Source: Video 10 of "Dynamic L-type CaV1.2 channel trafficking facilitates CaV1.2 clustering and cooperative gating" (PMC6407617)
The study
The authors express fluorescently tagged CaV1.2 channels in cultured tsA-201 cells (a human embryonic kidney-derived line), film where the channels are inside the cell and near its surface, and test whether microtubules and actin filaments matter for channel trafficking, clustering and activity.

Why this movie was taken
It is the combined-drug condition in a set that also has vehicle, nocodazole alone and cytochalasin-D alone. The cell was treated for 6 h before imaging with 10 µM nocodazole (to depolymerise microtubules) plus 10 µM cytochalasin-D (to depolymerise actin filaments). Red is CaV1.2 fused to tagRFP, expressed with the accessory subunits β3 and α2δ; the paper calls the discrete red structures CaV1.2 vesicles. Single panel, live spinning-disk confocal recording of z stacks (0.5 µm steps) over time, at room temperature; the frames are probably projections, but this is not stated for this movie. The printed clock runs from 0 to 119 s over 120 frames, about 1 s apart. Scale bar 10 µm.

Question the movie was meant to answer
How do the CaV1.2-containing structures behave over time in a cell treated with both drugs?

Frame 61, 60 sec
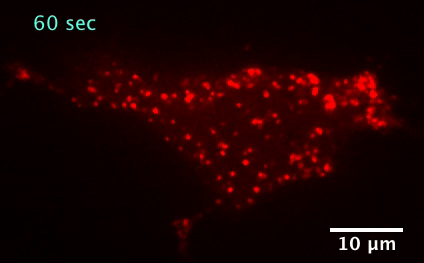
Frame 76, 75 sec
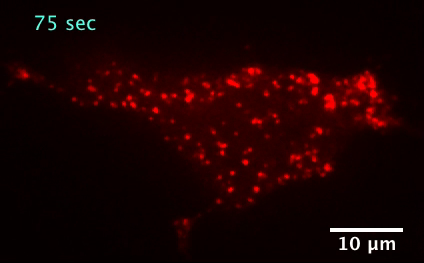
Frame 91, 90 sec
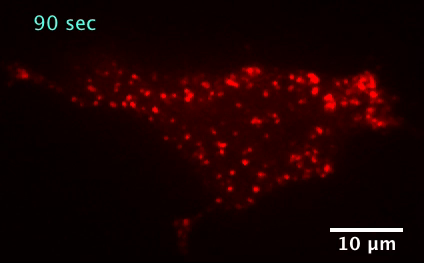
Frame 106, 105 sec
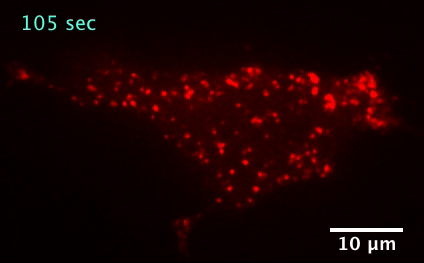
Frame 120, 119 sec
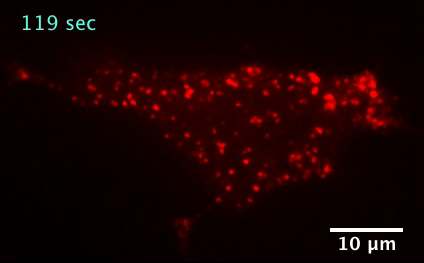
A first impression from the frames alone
A clump and its neighbours slip together in a short step, in a cell that otherwise creeps. Frames: the three-lobed clump and surrounding puncta advance toward the near cell edge by a few tenths of a micrometre, mostly between about 92 and 105 s and much faster than before. The arm next to them only creeps, and the broad end stays put. Inference: a step shared by neighbours suggests that stored tension is released locally, for example when an adhesion, residual actin focus or intermediate-filament link gives way. A surviving motor track would be expected to carry one vesicle away from its neighbours. The background treats the filaments as gone, so a patch that still bears load would be unexpected. A few earlier frames suggest slower creep before the step, so its onset may be less sharp than Note 7 states.

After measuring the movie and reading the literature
Part of a drugged cell shifts sideways together
In one cell treated with drugs against both microtubules and actin, a stretch several micrometres wide, with the channel-carrying spots in it, slid together by up to 0.4 micrometres in about 15 seconds while the far end stayed still; what pulled or released it cannot be told.

The cause of this movement cannot be tested here: there is no adhesion, actin, intermediate-filament or membrane label in the movie, and no beads. What can be tested is whether the step exists, and it does, once, in one cell.

The three-lobed CaV1.2 clump and its neighbours stay put until about frame 93, advance by about 0.4 um toward the upper margin by frame 107, with a short pause midway, and then slow. Spot tracking and patch registration agree. A step beats constant speed in 5 of 5 main-group spots; across the wider region 23 of 33 spots fit an upward step starting at frames 89-101, and 10 do not. A weaker pulse at about frames 41-60 shows that bursts are not unique to the end of the movie.

It is not drift: the broad end moves by no more than 0.04 um. The onset does not fall on a compression keyframe. Tilt or roll of the cell, seen in projection, is not excluded.

The first reader's geography needs correction. The inner arm does not merely creep; it takes part. Displacement is greatest at the clump, about half at 4.5-6 um and nearly nothing beyond 15 um. The upper edge beside the clump moves outward, and the lower arm edge moves inward in 3 of 4 strips. Individual spots hint at sideways convergence, but the fitted horizontal strain is not different from zero. The simplest reading is that part of the cell deforms and carries its vesicles along; a motor hauling one vesicle is not credible.

Release of stored tension is one possible source. A newly applied pull gives a similar time course, as magnetic-tweezer experiments show, and unlabelled neighbours surround treated cells in Video 17 and Fig. 6. Three of four other movies also contain coherent group shifts above 200 nm, including vehicle and nocodazole; cytochalasin-D alone has none. Two patches in the second double-drug movie move together while debris stays nearly still, but not as clean steps, and dye was added. Nothing here is therefore specific to the drug pair.

The paper reports mostly confined tracks and does not describe or plot a shared shift in the text and figures I opened; Fig. S4 graphs could be read only through their legend. The nearest work shows cytoplasm deforming as a continuum under local force, and keratin staying anchored and apparently tense after loss of both polymers. What remains new is one unprompted example in a doubly treated cell, and a caution that shared deformation can enter vesicle tracks.

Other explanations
1. Tension release (first reader), about 30%: abrupt onset fits; no label; an external pull gives the same curve; pause not predicted.
2. Unlabelled neighbour or retraction fibre, about 30%: outward-moving upper edge and vertical stretch fit; Video 17 and Fig. 6 show unlabelled neighbours around treated cells; none is visible here; the sideways convergence expected from a point pull is not significant.
3. Residual actomyosin pulse, about 15%: microtubule loss activates RhoA contraction (abstracts); 10 uM cytochalasin-D should oppose it; depolymerisation was not verified in this cell.
4. Bleb-like bulge or flow, about 8%: upper edge moves outward, but most of the lower edge moves with it.
5. Roll, height or focus change in projection, about 7%: not excluded.
6. Single vesicle on a motor track, <2%: movement is shared over several um.
7. Stage drift or codec, <3%: right end fixed; onset not at keyframes.

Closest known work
Nearest: PMC11572716 (opened, selected passages): local force displaces the cytoskeleton as a continuum, decaying with distance also after latrunculin B; fast then slow, with recoil on release. Same: decay and time shape. Differs: force imposed; single drugs in passages read. Left as new: an unprompted event of this kind in one nocodazole + cytochalasin-D cell.
PMC7924876 (opened): latrunculin B + nocodazole; keratinocytes retract, keratin stays anchored with straight filaments suggested to be under tension. Differs: cell type, minutes timescale, no seconds-scale step in passages read.
PMC4275901 (opened): fibroblast force fluctuations with abrupt transitions, myosin-driven, insensitive to nocodazole. No combined drugs.
PMC6125338 (opened): vesicle motion, cytochalasin-D or colchicine separately; near-boundary tracks discarded.
PMC5155589 (opened): particles swept by locomotion in amoebae.
PMC10008531 (opened): mitochondria under cytoskeletal drugs; no group step in passages read.
PMC7399486, PMC2705188 (abstracts only): microtubule loss and RhoA contraction.

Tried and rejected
Whole-field drift (right end fixed). Codec keyframes. Constant creep for the main group. Single-vesicle transport. Specificity to the double drug: not supported, since vehicle and nocodazole movies also show group shifts. Sideways convergence as a firm result: dropped, horizontal strain not different from zero. A few automatic tracks jumped between spots (for example x90,y81 at 0.97 um), and jittery tracks were excluded from later fits. First patch-scan script failed, rewritten.

